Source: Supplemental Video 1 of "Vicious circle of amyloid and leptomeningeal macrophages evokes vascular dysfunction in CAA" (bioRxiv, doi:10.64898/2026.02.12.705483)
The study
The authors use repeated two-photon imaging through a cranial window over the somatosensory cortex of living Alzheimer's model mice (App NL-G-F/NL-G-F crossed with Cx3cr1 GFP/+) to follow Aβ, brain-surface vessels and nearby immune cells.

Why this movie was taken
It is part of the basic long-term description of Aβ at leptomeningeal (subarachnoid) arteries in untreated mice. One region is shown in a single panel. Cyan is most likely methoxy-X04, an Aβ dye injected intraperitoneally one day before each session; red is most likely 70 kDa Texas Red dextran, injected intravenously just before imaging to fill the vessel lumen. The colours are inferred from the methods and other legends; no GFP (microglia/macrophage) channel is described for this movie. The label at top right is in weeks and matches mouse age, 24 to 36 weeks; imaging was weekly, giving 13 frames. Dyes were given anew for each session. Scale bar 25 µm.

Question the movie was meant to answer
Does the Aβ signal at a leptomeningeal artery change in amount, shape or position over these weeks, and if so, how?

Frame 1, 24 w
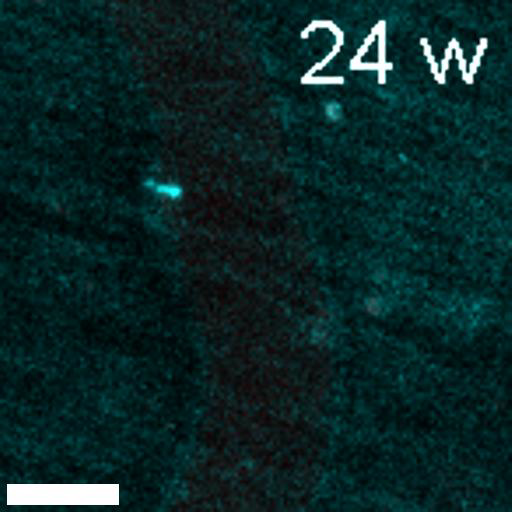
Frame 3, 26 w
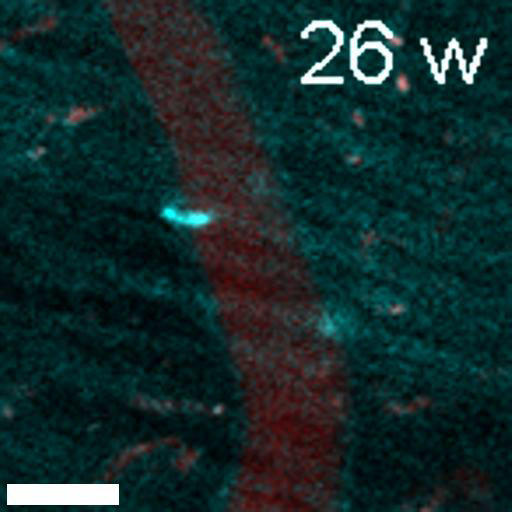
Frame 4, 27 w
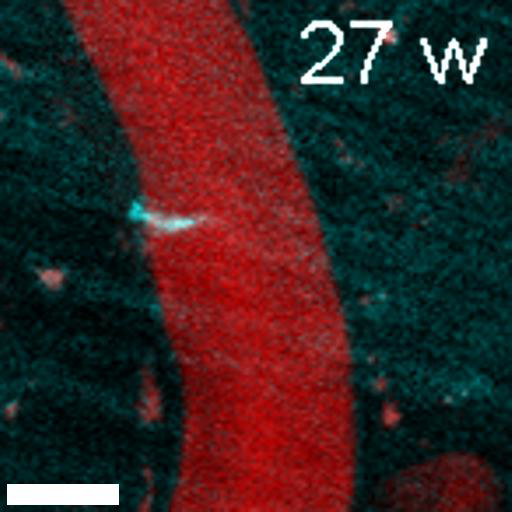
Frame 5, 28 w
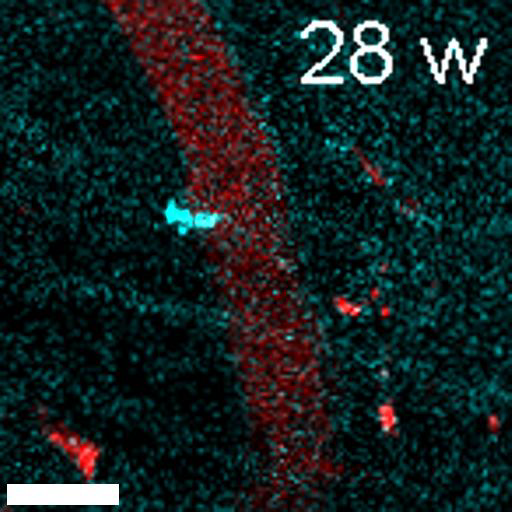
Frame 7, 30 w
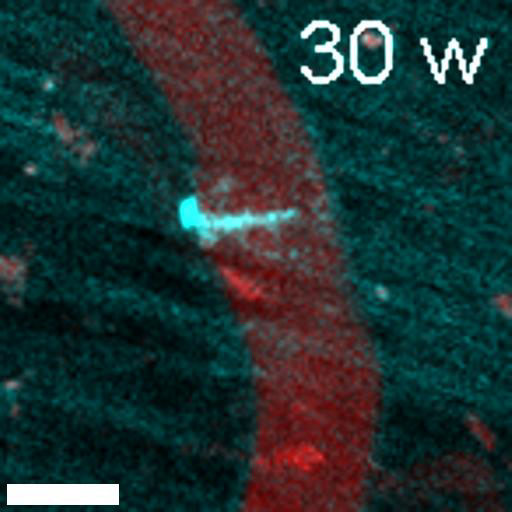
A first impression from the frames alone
Amyloid encircles the vessel far more than it spreads along it. The frames show the transverse reach rising from about 9 µm to about 40 µm over 12 weeks. Bright deposits stay within one short segment, while most of the visible wall remains free of them. Established: Aβ in human leptomeningeal arteries deposits first in muscle-layer basement membranes. Inference: growth may be guided around the circumference by the sheets between smooth muscle cells, with the cells themselves acting as a barrier to axial spread. The flanking arcs would then be rare crossings to the next sheet.

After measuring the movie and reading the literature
Artery amyloid grows into a short banded collar
Over 12 weeks a speck of amyloid on one brain-surface artery extends across the vessel into a short collar of thin strands, leaving the wall beside it bare; the paper already reports the ring, and earlier work places such rings between muscle cells.

Amyloid on brain-surface arteries is known to form bands. The question is whether one deposit grows mainly around its artery, and whether the muscle layer steers it. The second half cannot be tested here: neither movie labels muscle or basement membrane.

The growth is real, in one deposit. A speck 8.7 by 4.7 µm at 24 weeks becomes a strand 25.9 by 10.9 µm at 31 weeks and a collar about 40 by 20 µm at 36 weeks. Wall just below the ring stays at background in 13 of 13 weeks. The last frame is saturated, but the collar is there at 34 weeks.

'Far more' is too strong. In micrometres the gain across the vessel is twice the gain along it, nearer three times before week 31. In proportion the two are equal along the image axes, and about five- to six-fold against three-fold in the vessel's own frame. The earliest speck is oblique, not neatly circumferential. After week 32 the collar spans the visible width, so its measured width simply follows the vessel's changing diameter.

The main strand stays about 3 µm thick in six of six weeks read, close to the likely resolution, while the edge deposits thicken and flanking arcs appear 6-9 µm away, faintly from week 29. Video S2 shows several near-parallel strands, but their spacing is irregular: only 12 of 31 gaps are near 10 µm. In Fig 1J, by eye, two of three deposits start at an edge and cross, and all three have more than one strand at 36 weeks. Spaces between encircling muscle cells would give such shapes, but that is inference. Branching in S2 and muscle loss under heavy amyloid (Figs 1C, 4S) argue against a tight or lasting barrier.

The source paper reports spot-to-ring growth from this very movie and calls the bands circumferential; Fig 1M is the movie without week 28. The mechanism is largely known: in another mouse model surface-artery amyloid lies between muscle cells 'like a ring' (PMC7643327), and human amyloid begins in basement membranes between muscle cells (PMC4827375).

So the result is ordinary and well illustrated. What remains is a testable detail: whether new arcs arise one cell border away and joined to an anchor, or anywhere along the wall. That needs z-stacks of many deposits in mice with labelled smooth muscle.

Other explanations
1. Independent seeding of adjacent strands: arcs arise near thick anchors, favouring local spread, but weekly projections cannot separate the two; 40% for some arcs.
2. Dye dose or display gain revealing a pre-existing ring: background and gain fluctuate without trend to 35w while extent rises at noise-scaled thresholds; half-maximum masks fragment at 33-34w. May inflate 36w; 10% as main cause.
3. Projection and changing diameter: explains swings after 32w, not the rise from 8.7 to 26 µm before 31w; 10% as main cause.
4. Strain or macrophage clearance shaping the deposit: more arterial deposits after macrophage depletion (Fig 2M as described in text), no shape data; 15% contribution.

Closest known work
Nearest opened: PMC7643327: surface-artery amyloid in rings between smooth muscle cells, striped collagen IV; fixed APP/PS1 tissue, no time course. Left as new: only the week-by-week dimensions of one deposit. PMC4827375 (opened): human amyloid starts in basement membranes between muscle cells, later replaces them; sections. PMC12880530 (opened): human 3D surface-to-depth spread. PMC12096159 (opened) and PMC13488262 (opened): longitudinal mouse imaging, no strand growth found in passages read. Domnitz 2005 (cited by source) and Robbins 2006 (cited in PMC12880530) not opened; they may hold similar in vivo growth data.

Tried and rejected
Gradient edge fit and moments in its frame: unstable. Fixed grey-level thresholds: weekly gain and background merging. 36w strand thickness: saturation. A regular strand period in S2: not supported (12 of 31 gaps). S2 pitch relative to vessel axis: edge picks contaminated by a second vessel, none claimed. Seven literature searches found no openly available axial/circumferential growth measurement.

